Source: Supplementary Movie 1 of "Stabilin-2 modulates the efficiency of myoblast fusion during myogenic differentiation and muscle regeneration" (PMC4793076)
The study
The authors ask whether stabilin-2, a receptor that binds the lipid phosphatidylserine on cell surfaces, has a role in how muscle precursor cells join into multinucleated fibres, using cultured cells and mice.

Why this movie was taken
It tests stabilin-2 outside muscle, in mouse L cells, a fibroblast line described as lacking fusogenic activity, stably expressing stabilin-2 (L/Stab2). Single panel, transmitted light, no fluorescent marker; the paper calls the images DIC, although they look like phase contrast. The medium is not stated for the movie; related assays compare growth medium with a low-pH medium (DMEM, 2% horse serum, pH 6.8). The printed clock runs from 00:00 to 10:00 without units, most likely hours:minutes. With 61 frames that is about 10 min per frame, whereas the methods give 5 min acquisition intervals, so the frame interval is uncertain. No scale bar.

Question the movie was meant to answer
How do L cells expressing stabilin-2 behave over time, and what happens, if anything, between neighbouring cells and to the number of nuclei per cell?

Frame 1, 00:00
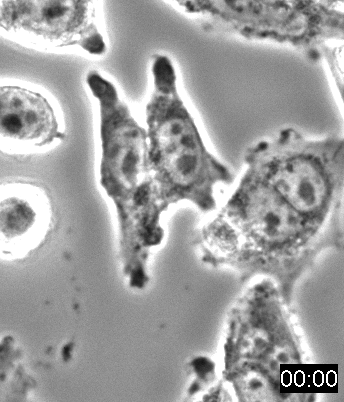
These are L fibroblasts, adherent cells that normally crawl, divide and touch neighbours while each keeps its own membrane and, usually, a single nucleus. Here they stably carry stabilin-2, a receptor for phosphatidylserine, a lipid that healthy cells hold mostly in the inner membrane leaflet. In myoblasts and some other fusing cells it is exposed locally on the surface, where a receptor on a neighbour could bind it and hold the membranes close. Merging the bilayers probably needs further machinery, so the test is whether the receptor lets these cells go beyond adhesion to share cytoplasm and nuclei.

At the start, two spindle-shaped cells lie flank to flank, each with one oval nucleus and dense nucleoli. A bright seam separates their upper bodies, but the border is lost among granules lower down, so close apposition is clear and continuity is not. One of them also reaches a broad, spread neighbour that appears to hold two nuclei, and the tapered cell below it already shows at least two, lying side by side. Earlier fusion, failed cytokinesis or overlap could each explain this, so multinucleation at time zero is not evidence of fusion. The round, strongly haloed cell nearby is weakly attached: mitotic, dying or not yet spread. No marker shows the receptor or phosphatidylserine.

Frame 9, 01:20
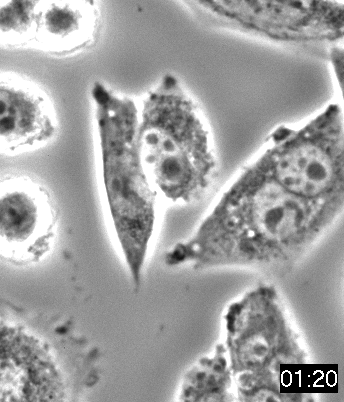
The paired fibroblasts are remodelling their adhesions rather than merging, so stabilin-2 has not led to visible fusion here in the first 80 minutes. The right-hand cell pulled in its foot from the binucleate neighbour and lifted its lower end, becoming a compact oval with a knobbly edge, while its partner drew out into a slim spindle. Loss of adhesions and cortical actomyosin contraction would probably do this. The lower border that was lost at the start now resolves into two outlines, arguing against broad continuity there, yet the flanks still touch. The oval cell's nucleus has shifted up against that contact; its clear nucleoli argue that the rounding is not yet mitotic.

Another fibroblast, at the corner of the field, has probably divided. It rounded between 00:30 and 00:50, lost its visible nucleolus, and by 01:20 shows two compact bodies side by side, although no chromosomes are resolved. Its daughters now press against each other, the arrangement from which a division can also fail.

The binucleate cell elongated and kept a mobile, dark tip, probably a ruffle, which came close to the spindle and then drew back; its two nuclei remain paired. The haloed cell is still round, without visible division.

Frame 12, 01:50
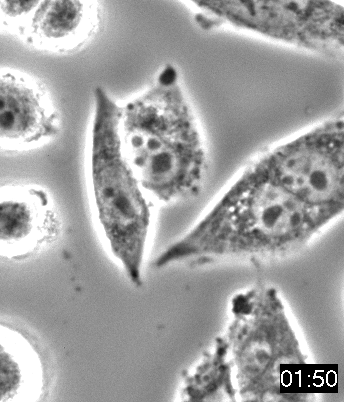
The paired fibroblasts are still two adherent cells holding on to each other without visibly mixing their contents. The seam now runs along most of their shared flank, and each side has its own nucleus: two dark nucleoli in the spindle, one large and several small in the oval cell. Contact alone has therefore not produced visible fusion, although a very small pore could not be seen here.

The two daughters of the corner cell have swollen but remain rounded and pressed together, with a narrow cleft between them at 01:50. They have not yet crawled apart, so separation may still be incomplete.

Around them, the cells keep probing. Dark knobs at their tips swell and thin again between frames, probably actin-driven ruffles or blebs. The binucleate cell's tip draws out into a taper toward the spindle's foot but leaves a gap, and the tapered cell below sends a knob, later a fine strand, toward its underside. Such brief contacts could give stabilin-2 a chance to bind exposed phosphatidylserine, but the binucleate cell still holds two nuclei.

The broadly spread cell at the field's edge pulled in its margin within about 20 minutes and became round and haloed. Mitotic entry or detachment could explain this; no chromosomes are resolved.

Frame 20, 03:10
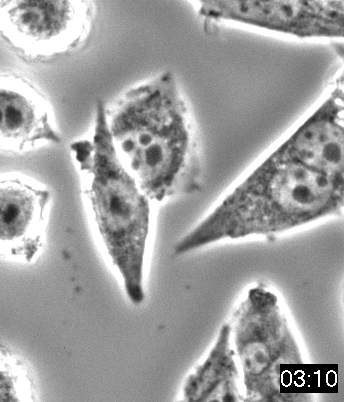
The fibroblasts are switching from rounding to respreading, yet the paired cells still keep separate bodies. The oval cell's nucleus holds the same cluster of nucleoli against the seam, and the spindle keeps its own nucleus, so prolonged contact has given neither visible mixing nor a nuclear gain.

The corner cell's daughters blebbed at 02:00, and from 02:10 a single, larger rounded body lies where both had been, with no cleft visible. They may have rejoined after an incomplete division, or one may have slipped behind the other or out of the field.

The oval cell now lays out a thin, pale lamella on its free flank, and the spindle pushes a dark, ruffled protrusion from its side toward a rounded neighbour that has grown a pointed process of its own. Actin polymerisation probably drives both. The next rounded cell becomes angular with a weaker halo, showing that it was viable.

The spindle's foot swelled close to the binucleate cell's tip at 02:00, but the tip later withdrew as that cell straightened, probably under tension. The cell that had rounded at the field's edge looked two-lobed at 02:20, then lost some of its halo: this favours division over detachment, without proving it.

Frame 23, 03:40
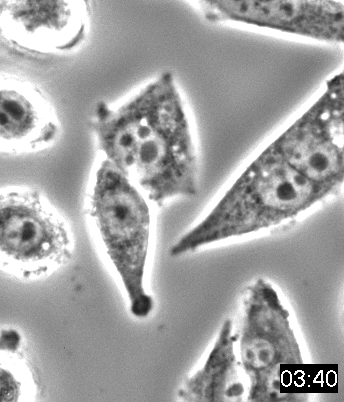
The spindle has released its upper anchorage and shortened, while the oval cell spreads into the space it left; the pair is exchanging territory, not visibly fusing. The spindle's long upper process persists to 03:30, then is gone by 03:40, leaving a blunt end below the oval cell's new corner. Adhesion release and actomyosin recoil would probably do this within one frame. The corner carries a dark knob where the process tip had been, so the oval cell may have advanced there, or taken over a remnant of the process; this frame cannot separate the two. The lower seam remains bright, and each cell keeps its own nucleus.

The spindle's side ruffle had collapsed by 03:20, and the rounded neighbour also withdrew its point, so that approach led to no lasting contact. The oval cell's free flank ruffled, then gained bright vacuoles, perhaps macropinosomes. The binucleate cell still has two nuclei, pressed together along a dark line.

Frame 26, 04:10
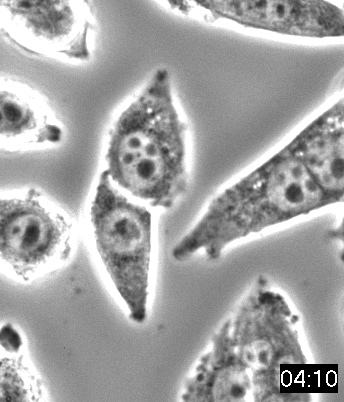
The clearest change is among the cells below the pair, where two fibroblasts have closed the gap between them, making this a candidate for fusion but not yet evidence of it. At 03:40 a bright cleft separated their upper bodies. It was largely gone by 03:50, while dark blebs or ruffles crowded the left cell's margin. Part of the bright border shows again beside that cell's nucleus at 04:00 and 04:10, so spreading and overlap explain the change at least as well as membrane merger. No nucleus has visibly crossed.

The original pair gives the opposite result: the oval cell withdrew its left corner and tapered, leaving a sharp, continuous border against the shortened spindle. Their contents still look unmixed, which argues against broad fusion after four hours.

The binucleate cell put out a short-lived knob near its tip, then broadened it. Its nuclei stay abutted; the dark line between them is probably compressed cytoplasm, although a tight cell border is not excluded.

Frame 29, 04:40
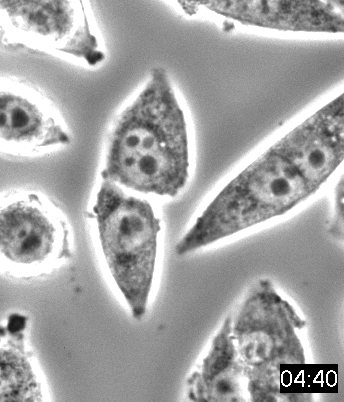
The two fibroblasts below the pair have re-established a clear boundary, which weakens the fusion candidate I raised at 04:10. By 04:20 a bright cleft has reopened between their upper ends, and it persists to 04:40, with the left cell tapering beside it and a separate nucleus on each side. Transient spreading and overlap now explain the earlier closure better, although their lower parts leave the view.

The binucleate cell resorbed its side knob by 04:20 and straightened into a smooth taper, while both nuclei shifted toward that tip together. Microtubule motors or actomyosin flow probably carry them. Their joint movement, and an outline without a notch where the dark line runs, favour two nuclei in one cytoplasm, but no nucleus was added. A neighbour replaced a mobile dark knob with a thin margin close to its underside, a new site of possible contact.

The original pair still keeps a bright seam and distinct nuclei; the spindle only broadened its upper end, so adhesion continues without visible mixing.

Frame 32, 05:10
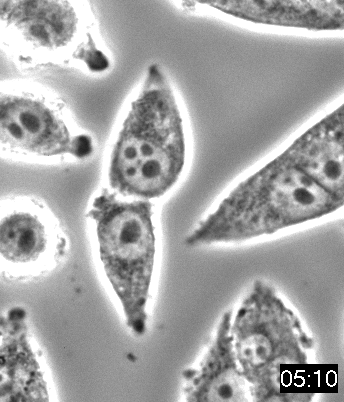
The binucleate fibroblast is rebuilding its leading end without gaining a nucleus. A dark, curled ruffle appeared beneath its tip at 04:50 and was gone by 05:00, when the front had broadened into a wedge. Actin-driven protrusion probably made the ruffle, and the cell then resorbed it or spread it out. Both nuclei moved back from the tip together, and the line between them sharpened. Its upper end fades into granular cytoplasm without notching the outline, which again favours two tightly pressed nuclei in one cell. The neighbour's thin margin withdrew from the underside, so that possible contact did not last.

The original pair now meets nearly end to end, and its bright seam and separate nuclei show no visible mixing. The spindle's foot swelled, then lengthened, while the oval cell drew out its free end. A rounded neighbour extends a dark knob toward the oval cell but leaves a gap.

Of the two cells below, the right one again shows its second pale nucleus beside the clock. It held two nuclei from the start, and the cleft to its neighbour is still open, so this is not a nucleus gained by fusion.

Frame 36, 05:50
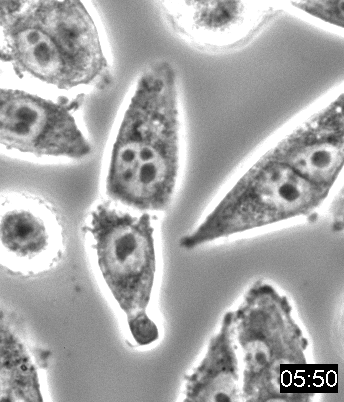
The fibroblasts are moving from knob-like probing to broader spreading, and no pair has visibly merged. The oval cell's free end raised a two-pronged, dark ruffle at 05:30 and flattened it into a thin lamella by 05:50, probably through actin assembly and new adhesions. Its nucleus stayed against the bright seam with the same four main nucleoli. The spindle's foot ended as a necked, paler bulge, probably a pressure-driven bleb where the membrane came off the cortex.

The neighbour facing the oval cell lost its knob by 05:20 and became a wedge, still without closing the gap. Above it, the cell at the corner where a division had occurred four hours earlier spread flat, exposing one clear nucleus and perhaps a second. A division that did not finish, or two daughters that rejoined, could leave such a cell. Meanwhile a flat cell at the field's edge rounded up within one frame at 05:30; mitotic entry or detachment could explain that.

The two lower cells again lost much of their upper cleft at 05:20–05:40, then regained it by 05:50. This reversibility favours overlap over fusion. In the binucleate cell, both nuclei slid back toward the tip together, with none added.

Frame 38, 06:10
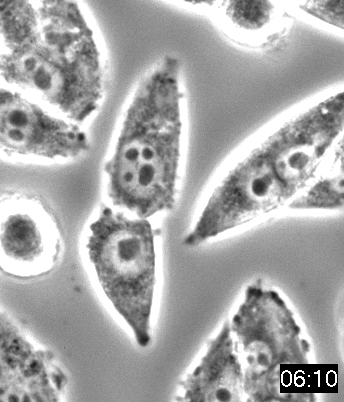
The binucleate fibroblast has gained a broad contact, but not a nucleus: a neighbour that barely reached its underside at 05:50 had become a wedge against that flank by 06:00 and lies along it at 06:10. The neighbour probably crawled in by actin-driven protrusion and new adhesion. Such contact could let stabilin-2 engage any exposed phosphatidylserine, but a bright border still separates the two cells. The binucleate cell's outline briefly bulged, then smoothed as both nuclei moved tipward together. The dark line remains confined to where they meet, consistent with shared cytoplasm.

The spindle resorbed its foot bleb by 06:00 and re-formed a dark, tapered tip, as expected if the cortex reassembled and contracted. Its seam with the oval cell persists, but at 06:10 it is pinched where the two margins meet at a fine point; their nuclei stay separate.

The spread fibroblast that came from the corner cell advanced along the wedge-shaped one, narrowing their gap to a bright line. Its second nucleus is now more convincing; it was suspected before this contact tightened, so this is not evidence of new fusion, and incomplete division is a likelier source.

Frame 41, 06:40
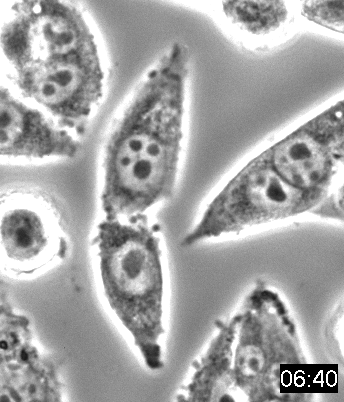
The binucleate fibroblast now gives better evidence that its two nuclei share one cytoplasm. As the nucleus farther from the tip shows more of its outline, the dark line curves around its rim by 06:30, and at 06:40 it still hugs that nucleus where the other presses against it. I earlier left a tight cell border open; a nuclear margin with squeezed cytoplasm now fits better. The extra small nucleoli probably came into view as the nucleus turned or flattened, and no nucleus was added. The neighbour under its flank had largely withdrawn by 06:40 behind a bright border.

The oval cell sent a curled process toward the wedge-shaped cell at 06:30 and lost it within one frame, probably a failed actin-driven ruffle. Its nucleus, steady for the previous hour, turned by about 30 degrees between 06:10 and 06:40 while the seam was still present. Its contact with the spindle now carries small blebs or vesicles, but bright gaps remain and the nuclei stay separate.

The spread cell beside the wedge now clearly shows two nuclei. A cell at this place divided about five hours earlier and its daughters never visibly separated, so failed cytokinesis or rejoined daughters are the likeliest sources, though its body is cut by the field's edge.

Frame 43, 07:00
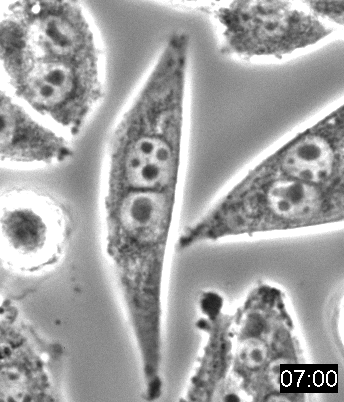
The paired fibroblasts have now fused, the first convincing merger in this movie. After more than six hours of contact, their seam vanished between 06:40 and 06:50, leaving one spindle with an uninterrupted outline and two nuclei recognisable from before: the oval cell's with four nucleoli, and the former spindle's with one large nucleolus. Overlap would probably leave an edge or notch, and neither shows. A membrane pore probably opened and widened within one frame interval, after a long adhesive phase.

The contents then rearranged. The single-nucleolus nucleus moved toward its nearly stationary partner, became elongated and indented at 06:50, perhaps by inflowing cytoplasm, and by 07:00 was rounder and pressed against it. Microtubule motors or actomyosin flow could drive this. The dark line between them resembles the binucleate cell's, supporting two nuclei in one cytoplasm there too.

Stabilin-2 probably helped hold these membranes together, but this movie has no receptor-negative control. Reopening of an old division bridge also remains possible.

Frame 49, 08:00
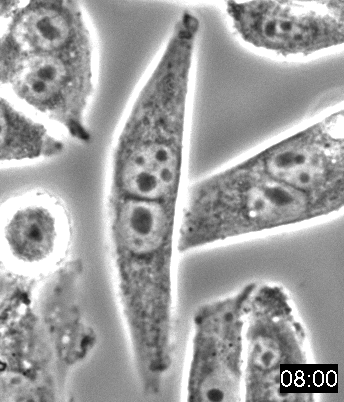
The fused fibroblast is settling into a stable cell with two nuclei, which supports true fusion over brief overlap: for another hour it keeps one smooth outline, no seam returns, and each end makes its own ruffles. The nuclei press together more flatly but do not merge. The four-nucleolus nucleus turns gradually within the cell by about 40 degrees, mostly in the second half of the hour. In other fibroblasts, dynein pulling on microtubules can rotate nuclei, and it may do so here.

The older binucleate cell has meanwhile become a possible next partner. Its tip stays pointed beside the fused cell until 07:30, then spreads within one frame into a front that widens along that flank to 08:00, probably through actin assembly and new adhesions. Its nuclei first trail behind, then follow the front. This larger contact could let stabilin-2 bind any exposed phosphatidylserine, but the bright border is unbroken and no nucleus has crossed.

Below, the left fibroblast spreads to reveal its own nucleus behind a clear cleft, further weakening that earlier fusion candidate.

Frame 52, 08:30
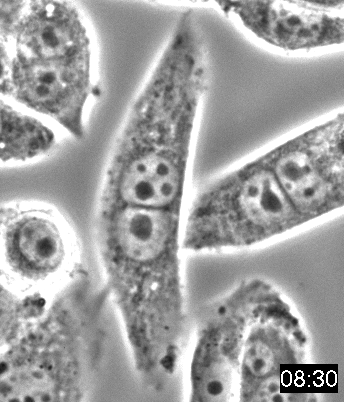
The fused fibroblast is flattening and drawing new neighbours into contact, but it has gained no further nucleus. Its sides widen into thin margins with a weaker halo, probably through actin-driven spreading, and bright vesicles appear in its lower half. The two nuclei stay pressed together, and their turning has largely stopped.

The flat cell on its free side reached that flank with a knobbed process by 08:10, broadened it into a thin sheet by 08:20, then drew back to a narrow point. The sheet's retreat argues for adhesion or overlap, not broad fusion. On the opposite flank the binucleate cell remains behind a bright border while its nuclei swing into line along its axis, still abutted.

The rounded neighbour again shows an intact nucleus with a large nucleolus, so it is in interphase, not mitosis. Below, the left cell's dark ruffles flatten into a front arching over the right cell. The right cell's second nucleus is in view again; it was there at the start, and the persistent cleft argues against fusion between the two.

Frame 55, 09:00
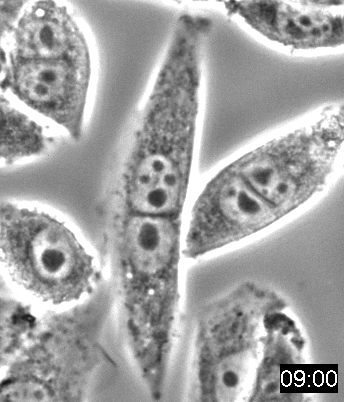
The fused fibroblast is stretching out again while two neighbours close in on it, but it still holds only two nuclei. Its foot lengthens into a fine tail, its upper end raises a small dark ruffle, and a thin margin extends along its free flank, so tension along its axis and local actin assembly probably act together. The four-nucleolus nucleus has reversed its turning: after a pause it swung back by about 30 degrees, mostly between 08:50 and 09:00, as if the forces on it had changed balance rather than driving steady rotation.

The rounded neighbour stays round to 08:40, then elongates and reaches that thin margin with a knobbed tip, its single nucleus intact. A bright border remains, as it does along the binucleate cell, which contracts into a lemon shape as its nuclei move together toward the front. The flat cell has spread out again and holds a thin sheet close to the fused cell's lower flank, with a pale border between them.

In the cell beside the wedge, the two nuclei now abut along a dark line without an outline notch. That line formed between nuclei already seen there, so it reflects rearrangement, not new fusion.

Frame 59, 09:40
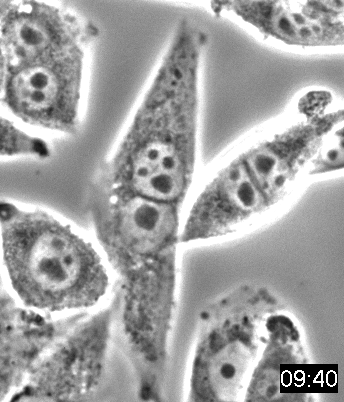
The fused fibroblast keeps two nuclei, while its neighbours press closer without a visible second merger. Its free margin raised curled ruffles and a dark knob around 09:10–09:20, then flattened, probably as actin protrusions settled into a lamella. Both nuclei shifted together toward its upper end, and the four-nucleolus nucleus swung back by roughly another 15 degrees, continuing its reversed turn. The rounded neighbour spread against this flank but remains behind a bright border.

The older binucleate cell keeps its contact on the opposite flank. At its tip the bright border thins, and a fine strand crosses toward the fused cell at 09:40. This could be a small protrusion overlapping it; no nucleus or bulk cytoplasm has crossed. Its rear narrowed and formed a granular, necked bulge by 09:20 that persists, either cytoplasm squeezed out by contraction or a fragment being shed, as another cell came alongside.

In the cell beside the wedge, the nuclei moved apart between 09:10 and 09:40, leaving granular cytoplasm and no border between them. The earlier dark line there was therefore probably compressed cytoplasm, strengthening that reading for the other binucleate cells.

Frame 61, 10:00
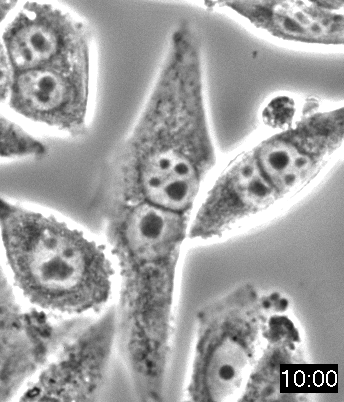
The fused fibroblast ends the movie with two nuclei and a broader contact, but no visible second merger. Its upper flank spreads into a corner along the older binucleate cell between 09:50 and 10:00, probably by actin-driven protrusion, and both nuclei shift toward that side. The bright border between the cells remains continuous, and the strand crossing it at 09:40 has transferred no visible cytoplasm.

The binucleate cell's rear broadens as the neighbour alongside it withdraws. Its granular bulge lies apart as a rounded body by 10:00, which fits a shed fragment or attached cell debris better than a lasting extension of the cell.

In the cell beside the wedge, the nuclei meet again and the dark line returns, so the line appears and disappears with nuclear contact, as squeezed cytoplasm should.

Ten hours thus give one convincing fusion after prolonged adhesion, against many contacts without one. This fits stabilin-2 promoting fusion. Published work reports that L cells do not fuse in culture without the receptor (PMC6723754), but no receptor-negative cells are shown in this movie.

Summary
L fibroblasts carrying stabilin-2 crawl, ruffle, round up and respread, making and breaking many contacts. The receptor could bind phosphatidylserine exposed on a neighbour and hold membranes close, but opening a pore probably needs further machinery. From 00:00 two cells lay flank to flank. They rounded, respread and traded space (03:40), then met nearly end to end from about 05:10, keeping a bright seam and separate nuclei. Between 06:40 and 06:50 the seam vanished, leaving one spindle with both recognisable nuclei: one with four main nucleoli, one with a single large nucleolus. These nuclei pressed together by 07:00 and stayed paired to 10:00 while the cell stretched, spread and ruffled at both ends. An older binucleate cell broadened its contact with the fused cell from 07:30, but a bright border persisted and no nucleus crossed. Other approaches were brief or remained separated by borders; the apparent closure between the two lower cells at 04:10 reopened. Elsewhere a cell at the corner of the field rounded and split into two bodies at about 01:20; their cleft was no longer visible by 02:10, and a binucleate cell later spread from that place.

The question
Partly answered. Most contacts between L/Stab2 cells led to no visible fusion, but one pair changed from two mononucleate cells into one binucleate cell. Separate bodies at 03:40 and 05:50, seam loss between 06:40 and 06:50, and one smooth outline around both nuclei at 08:00 and 10:00 show this. Three hours without a returning seam argue against overlap. Other binucleate cells were present at the start or, in the corner cell, probably arose from a division that failed or whose daughters rejoined, so they cannot be counted as fusions of unrelated cells. The movie shows that these cells can join, although reopening of an old division bridge is not excluded for the pair. A review reports that L cells do not fuse in culture and that forced stabilin-2 expression lets them (PMC6723754). Without receptor-negative cells, a cytoplasmic marker or phosphatidylserine labelling, this movie alone cannot show that stabilin-2 caused the merger.

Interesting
First, the fusing pair remodelled a flank contact into a nearly end-to-end one; the margins met at a fine point at 06:10, and small blebs or vesicles appeared there by 06:40, just before merger. Local phosphatidylserine exposure or a weakened cortex might prime fusion. One event makes this a low-confidence idea; image a phosphatidylserine probe, F-actin and tagged stabilin-2 across many pairs, and block phosphatidylserine.

Second, the nuclei came together within about 10 minutes of seam loss and stayed abutted. The four-nucleolus nucleus had begun turning before the merger (about 30 degrees, 06:10–06:40), turned on by about 35 degrees from 07:00 to 08:00, paused, then swung back, about 30 degrees of it by 09:00, ending within roughly 20 degrees of its 05:10 orientation. The turning is thus an oscillation, not steady rotation set off by fusion; dynein or actomyosin forces are guesses. Label microtubules and centrosomes, then inhibit dynein or myosin II before and after fusion.

Third, several cells were binucleate without a fusion of neighbours being seen, and one of them follows an apparently incomplete division. Failed cytokinesis could therefore inflate counts of multinucleated cells. Mix cells with differently labelled nuclei, follow their lineages, and compare with parental L cells.

